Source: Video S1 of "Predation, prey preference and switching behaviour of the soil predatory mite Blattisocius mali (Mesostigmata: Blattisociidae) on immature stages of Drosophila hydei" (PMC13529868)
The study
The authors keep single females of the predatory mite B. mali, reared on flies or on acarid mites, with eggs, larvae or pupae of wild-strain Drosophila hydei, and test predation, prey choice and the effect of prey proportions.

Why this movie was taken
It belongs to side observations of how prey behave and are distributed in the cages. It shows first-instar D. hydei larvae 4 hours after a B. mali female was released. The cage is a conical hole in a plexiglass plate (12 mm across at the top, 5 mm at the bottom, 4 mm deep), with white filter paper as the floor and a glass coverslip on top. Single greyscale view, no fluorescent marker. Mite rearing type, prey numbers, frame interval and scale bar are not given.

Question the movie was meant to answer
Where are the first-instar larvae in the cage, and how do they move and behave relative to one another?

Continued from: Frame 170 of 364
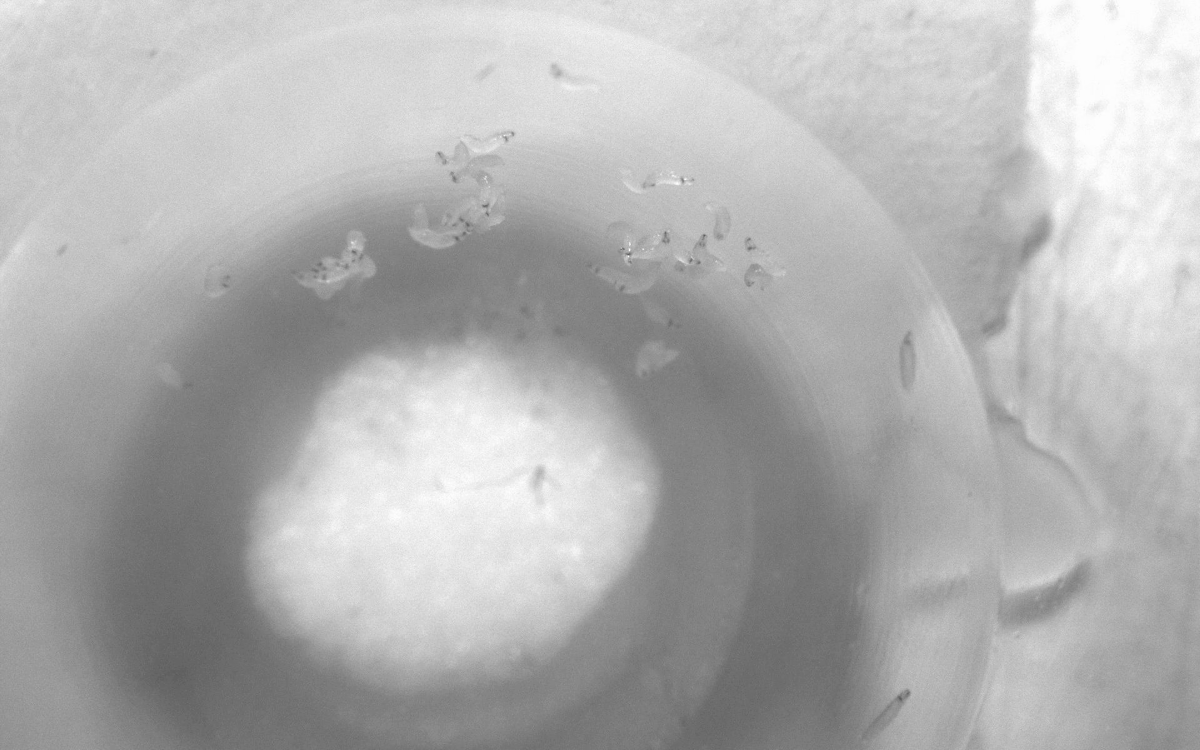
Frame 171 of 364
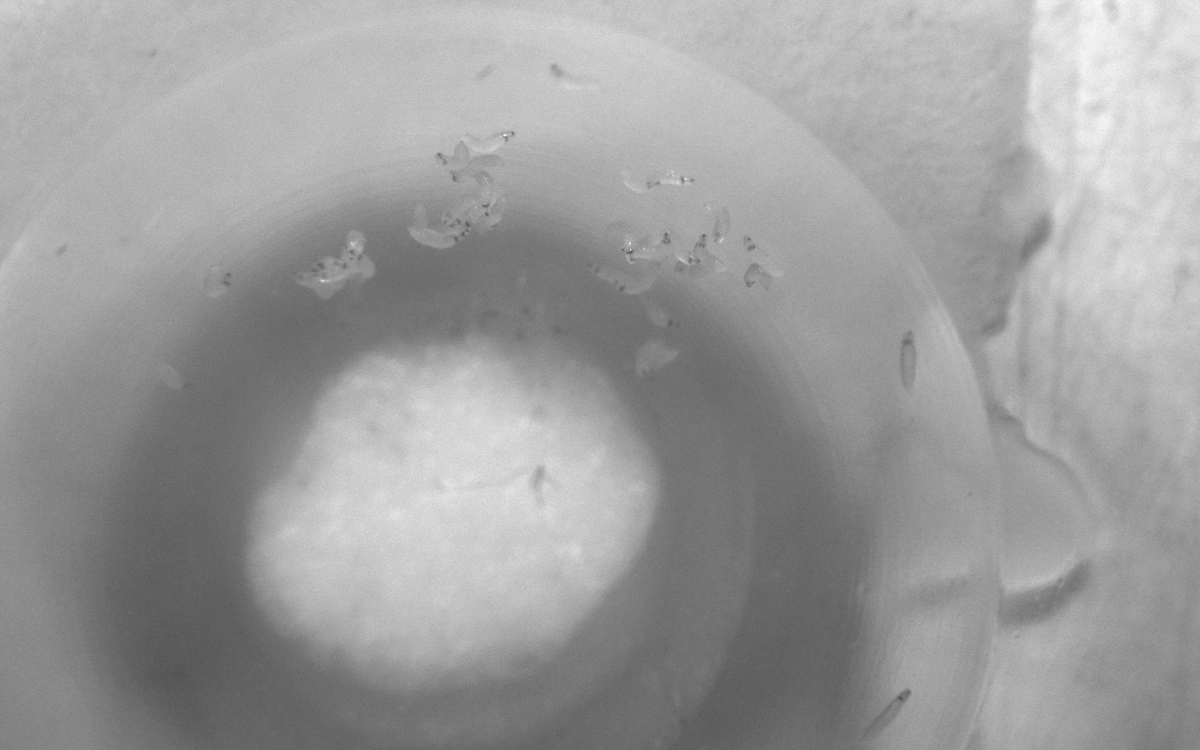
The larvae do not change visibly as a system over this single frame step, and the mite is still out of view. The whole scene dims at once by about a tenth, the paper included, so the fainter bodies reflect exposure or illumination rather than any change in the larvae.

Groups and singles keep their sites. The near-rim larva holds its hooked mouth end, the lone side-wall larva stays straight, and the compact cluster keeps several mouth ends along one side. At most, small posture shifts occur around the outer group, too slight to separate from ordinary flexing. Larvae can therefore hold a bend from one frame to the next, which fits intermittent sweeps with pauses between them, though one step cannot show whether they are resting or held by a moist film. Brightness steps have recurred since the start of the movie, so this one is probably lamp or camera flicker and does not test how larvae respond to light.

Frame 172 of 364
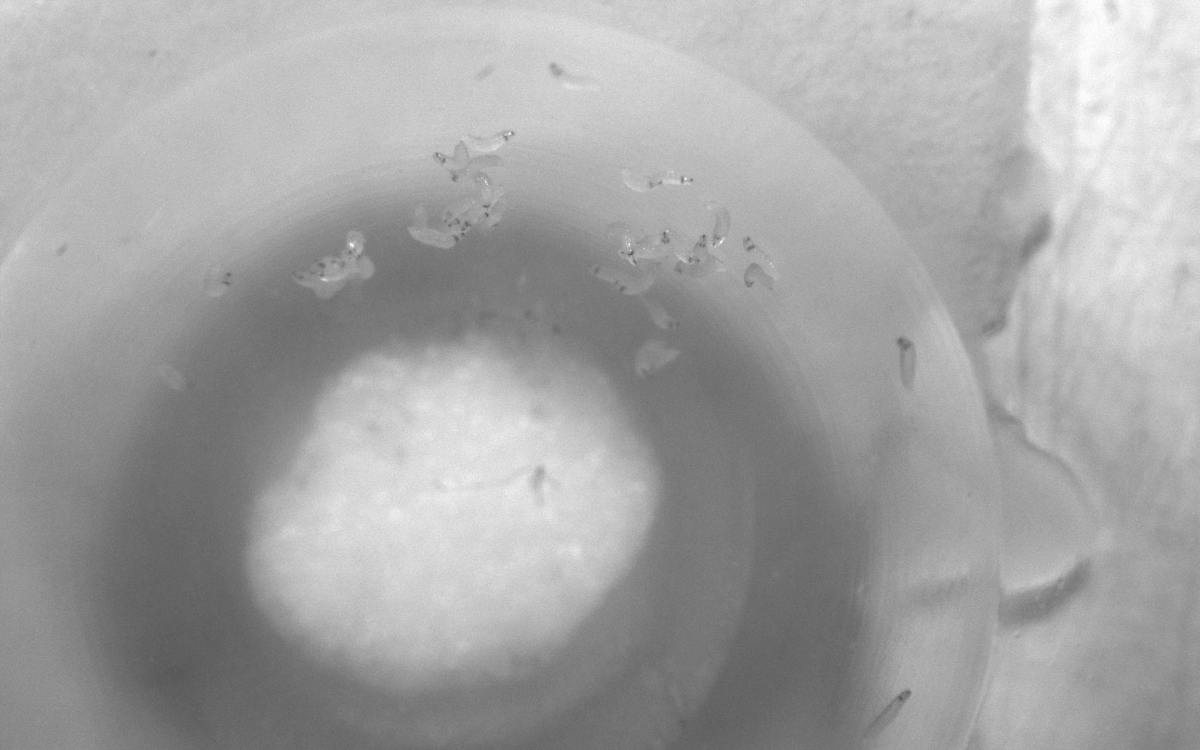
The larvae make small, separate posture changes within one frame step, with the mite still out of view. The lone side-wall larva, straight a frame ago, pulls in its front end and cocks its mouth end to one side while its rear stays about where it was. Its hold on the straight posture was therefore a short pause, and a sweep can begin within a single frame interval. Close to the outer group, one larva arches a little more and a curled neighbour shifts slightly, but the near-rim larva keeps its hook and the lower side-wall larva stays stretched.

The paper brightens slightly again as these moves occur, but such flicker has run throughout the movie and most larvae do not react. The side-wall larva has also re-bent many times before, so self-generated probing is the better reading. No larva joins or leaves a group.

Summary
A walking predator searches at close range among prey that wriggle but hardly travel. The notes cover frames 1–172; the frame interval is unknown. The *B. mali* female follows the rim, walks over the near-rim larva (frames 10–14), overlaps the lone side-wall larva (24) and leaves view by about frame 42. She returns at 73–74, crosses above the paper (74–81), passes between the upper and middle groups (about 90), reverses near the rim (99–103), recrosses the near-rim larva (110–114), passes the opposite wall at larval depth (122–128) and leaves by 144. No attack or feeding is visible. Satiation fits; walking out of reach under the coverslip could explain only some passes.

The larvae bend, stretch and sweep their mouth ends throughout, with or without her in view. Rear ends usually stay put, but the lone side-wall larva holds its mouth end fixed from about frame 88 to 136 while its rear swings, so either end can be the held one. Slow displacement occurs: the lower single on the opposite wall ends about a body length nearer the paper. The groups rearrange but persist.

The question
The movie answers this partly. Most visible larvae sit on the sloping wall, in several touching groups along one side, with singles elsewhere (frames 1, 38, 81, 135, 172). They mainly flex and sweep in place, without synchrony or mass dispersal, including while the mite is out of view (about 42–73, 144–172). Neighbours touch and overlap; the compact cluster tightens by frame 135 and opens by 159. One larva beside it moves about a third of a body length into a knot of mouth ends at the upper group (139–159), so membership is not fully stable. *D. melanogaster* larvae leave substances on surfaces that attract other larvae (PMC4270068), but here attraction, shared moisture and hatching site remain unseparated. The lower cage is out of view, and there is no mite-free control.

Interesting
1. *The mite repeatedly passes larvae without attacking.* Starved *B. mali* females do eat first-instar *D. hydei* (PMC10531691), so she may be sated or put off. The passes are clear (frames 10–14, 24, 110–114, 126), but contact is uncertain. Later in the file, examined more coarsely, her forelegs overlap the side-wall larva at 201–203; it bends and she backs off about a body length. From about 225 to the end she stands beside the outer group while larval mouth ends reach her forelegs and front, without a clear seizure. Film from the side as well, comparing starved and fed females and scoring foreleg contact, retreat and attack.

2. *Larvae make repeated strokes with little travel.* The single on the opposite wall stretches and shortens by frame 73, yet shifts only about a body length by 172. Second instars in a companion movie of this study crawl freely, mouth end first. A water film may hold the smaller first instars, or they may grip by choice, as the swap of fixed end suggests. The limited travel is well supported; the cause is a guess. Vary wall wetness without mites and measure crawling speed in both instars.

3. *Larvae show no visible group alarm.* The groups neither scatter nor bend together as she passes, and the side-wall larva's shift at frame 24 is smaller than its own earlier and later swings. They may not detect her, or may respond only to touch or injury. Confidence is moderate. Compare tracked bending with mites, mite odour, a fine-hair touch and a pierced neighbour, against untouched controls.

